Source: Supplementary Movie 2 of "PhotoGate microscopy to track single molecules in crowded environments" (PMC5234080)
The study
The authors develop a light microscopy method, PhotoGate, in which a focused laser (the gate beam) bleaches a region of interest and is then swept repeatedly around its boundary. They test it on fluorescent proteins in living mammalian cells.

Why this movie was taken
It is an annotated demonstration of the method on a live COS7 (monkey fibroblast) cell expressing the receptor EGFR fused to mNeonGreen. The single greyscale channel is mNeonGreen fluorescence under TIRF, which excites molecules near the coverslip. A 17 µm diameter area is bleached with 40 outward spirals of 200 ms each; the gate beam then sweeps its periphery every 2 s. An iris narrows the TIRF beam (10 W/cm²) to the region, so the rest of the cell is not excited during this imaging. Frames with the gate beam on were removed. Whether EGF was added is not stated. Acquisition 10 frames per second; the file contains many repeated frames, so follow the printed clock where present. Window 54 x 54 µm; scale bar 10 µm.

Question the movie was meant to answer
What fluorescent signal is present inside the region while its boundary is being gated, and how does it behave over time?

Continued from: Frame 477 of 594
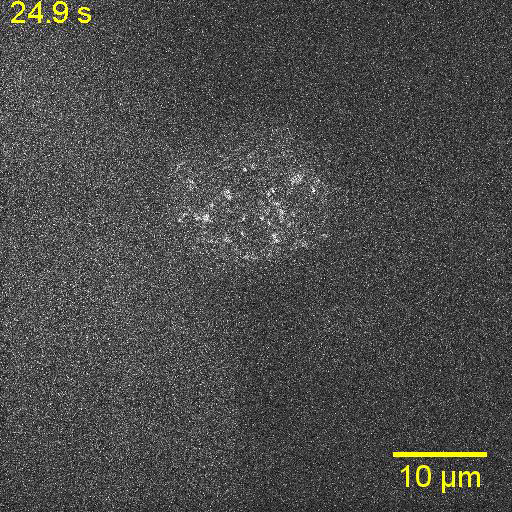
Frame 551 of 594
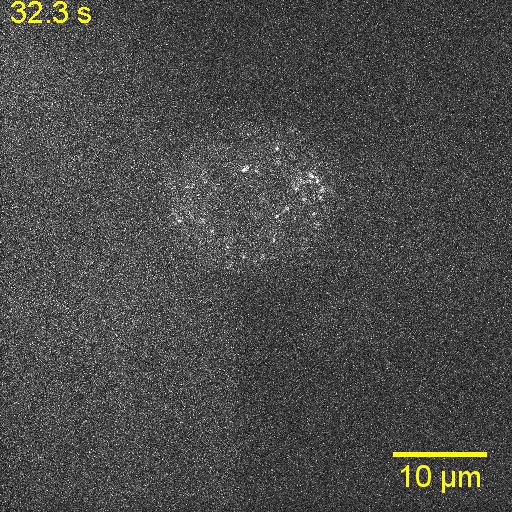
The patch keeps losing visible receptors, most of all from its interior. EGFR-mNeonGreen still spans the same roughly 17 µm, but spots fall from about 40 to about 32; the interior loses nearly half of its spots, and on one flank a prominent group has mostly faded. Bleaching by the imaging light and by the gate sweeps is probably outpacing dark-state recovery and delivery. No front of receptors advances from the reserve.

Held receptors turn over too. The central spot keeps its place for about ten seconds in all, then vanishes within about half a second near 27.5 s, between two sweeps, and does not return. Bleaching of a few fluorophores, or a vesicle leaving the evanescent field, would look like this. The remaining interior spot held since the start fades at about the same time. Meanwhile a different spot, about 3.4 µm from the central one, appears at about 24 s and stays within about 0.2 µm to the end of this interval. A dimmer spot about 8.5 µm from that newcomer also keeps its place but fades and recovers, as blinking or partial turnover would produce. Confinement therefore recurs at several separate sites rather than at one.

Toward the free margin, a group 2–3 µm wide persists. Many of its spots change, but the bright site within it keeps recurring at the same place. Vesicle delivery or leakage past the gate could replenish it.

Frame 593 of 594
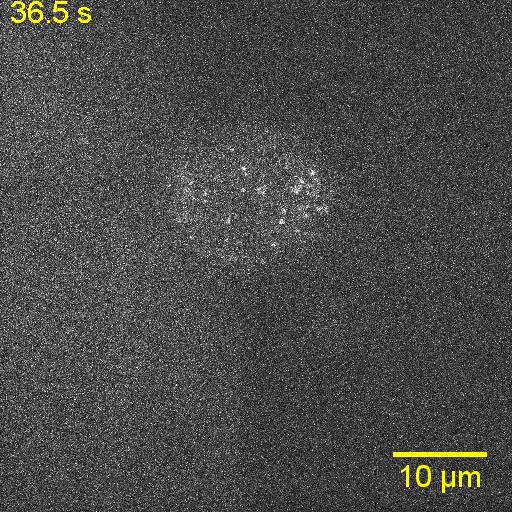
The gated patch ends with receptors still sparse enough to see separately. Over 4.2 s the count stays near 32 EGFR-mNeonGreen spots, so the earlier loss has almost stopped. Gate sweeps still cut the fluorescence abruptly by around a tenth, and it partly recovers in between, so removal and reappearance are again close to balance, at a lower density than before. Nothing refills from the rim.

The newer held spot and the dimmer one about 8.5 µm away stay within about 0.2 µm, where free diffusion at 0.1 µm²/s would give about 1.3 µm, further supporting confinement. The former central spot does not reappear. In another part of the interior, two spots about 1 µm apart are visible side by side at about 33 s and then brighten and dim in turn. An apparent jump between them is more likely alternation of two neighbouring sites than one receptor released from a trap.

The group toward the free margin persists while most of its members change, and its bright site still recurs in place, so local replenishment remains possible, but no spot clearly bursts and spreads. The repeated losses show that the gate removes fluorescent receptor, chiefly near the boundary. Whether it alone keeps the density low cannot be told without an ungated period in this cell.

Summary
EGFR-mNeonGreen densely covers this COS7 cell's basal membrane (frame 1). The iris narrows excitation (frames 11–21), leaving an unlit but still fluorescent reserve. By frames 67–95, before the printed clock starts, bleaching opens a dark area that widens from about 5 to 27 µm along its longest axis, destroying fluorophores faster than receptors can replace them. The cell keeps its outline, so it has bleached rather than retracted, and the receptors are probably still present but dark. A thick, probably perinuclear, pool resists longest.

At 0.0 s about 20 separate spots are visible. They shift by up to about 0.4 µm in 0.3 s, as membrane diffusion near 0.1 µm²/s would produce. Their number roughly triples within 3.5 s, to about 60, stays there until about 13 s, then falls steadily to about 32 by 32 s and levels off. Spot size does not change, so this is loss of fluorophores rather than focus. Most spots move, blink, bleach or are replaced; several stay in place for many seconds. At 36.5 s the roughly 17 µm disc remains sparse, with no front of receptors advancing from the rim.

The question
Partly answered. The signal is a sparse population of point-like EGFR-mNeonGreen spots, many probably single molecules, though no bleaching steps were measured and some may be dimers or clusters. It rises threefold, holds for about 10 s, then halves, so "nearly constant" fits only the middle.

The gate's action is visible. About every 1.9 s on the printed clock, which omits the removed gate frames, fluorescence drops abruptly: on average about 13% near the rim and 6% in the interior. It mostly returns within 1–2 s. The gate therefore removes fluorescent receptors, most strongly near the boundary. In the study's ungated movie of another cell with the same fusion (Supplementary Movie 7), the patch instead brightens more than tenfold within 13 s, without such periodic losses. That favours a real contribution from gating, but the cells, light dose and display differ. The area bleached by frame 95 also extends roughly 2–7 µm beyond the disc, which at 0.1 µm²/s takes about 10 s to 2 min to cross, so slow lateral refilling is partly expected anyway.

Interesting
1. Spots triple within 3.5 s, interior and rim together, and the ungated cell's interior also brightens at least as early as its edge. Lateral diffusion at 0.1 µm²/s cannot do this. Dark-state recovery of mNeonGreen, as known for GFP [PMC4169462], is likelier; intracellular delivery remains possible. Confidence is moderate. Fixed cells would test this: diffusion and trafficking stop, but dark-state recovery should continue.

2. Several sites hold receptors within about 0.3 µm: two interior spots 2 µm apart (from 0 s to about 23 and 28 s), a central one (about 17–27.5 s), another 3.4 µm from it (about 24–36 s), and a dimmer one (about 20–36 s, intermittently from about 12 s). Confinement is likely, but its cause is unknown. In other cells EGFR is immobilized in coated pits, even without ligand [PMC4648588]. Two-colour imaging with clathrin light chain, with and without EGF, would test this.

3. A site near the rim on the free-margin side recurs in place from about 20 to 36.5 s while neighbours change. It brightens and dims without spreading, so a held cluster or docked endosome fits better than fusion; leakage past the gate or recovering fluorophores could also feed it. Confidence is low. EGFR carrying an extracellular pH-sensitive tag would reveal fusion, and endosome markers would identify the compartment.

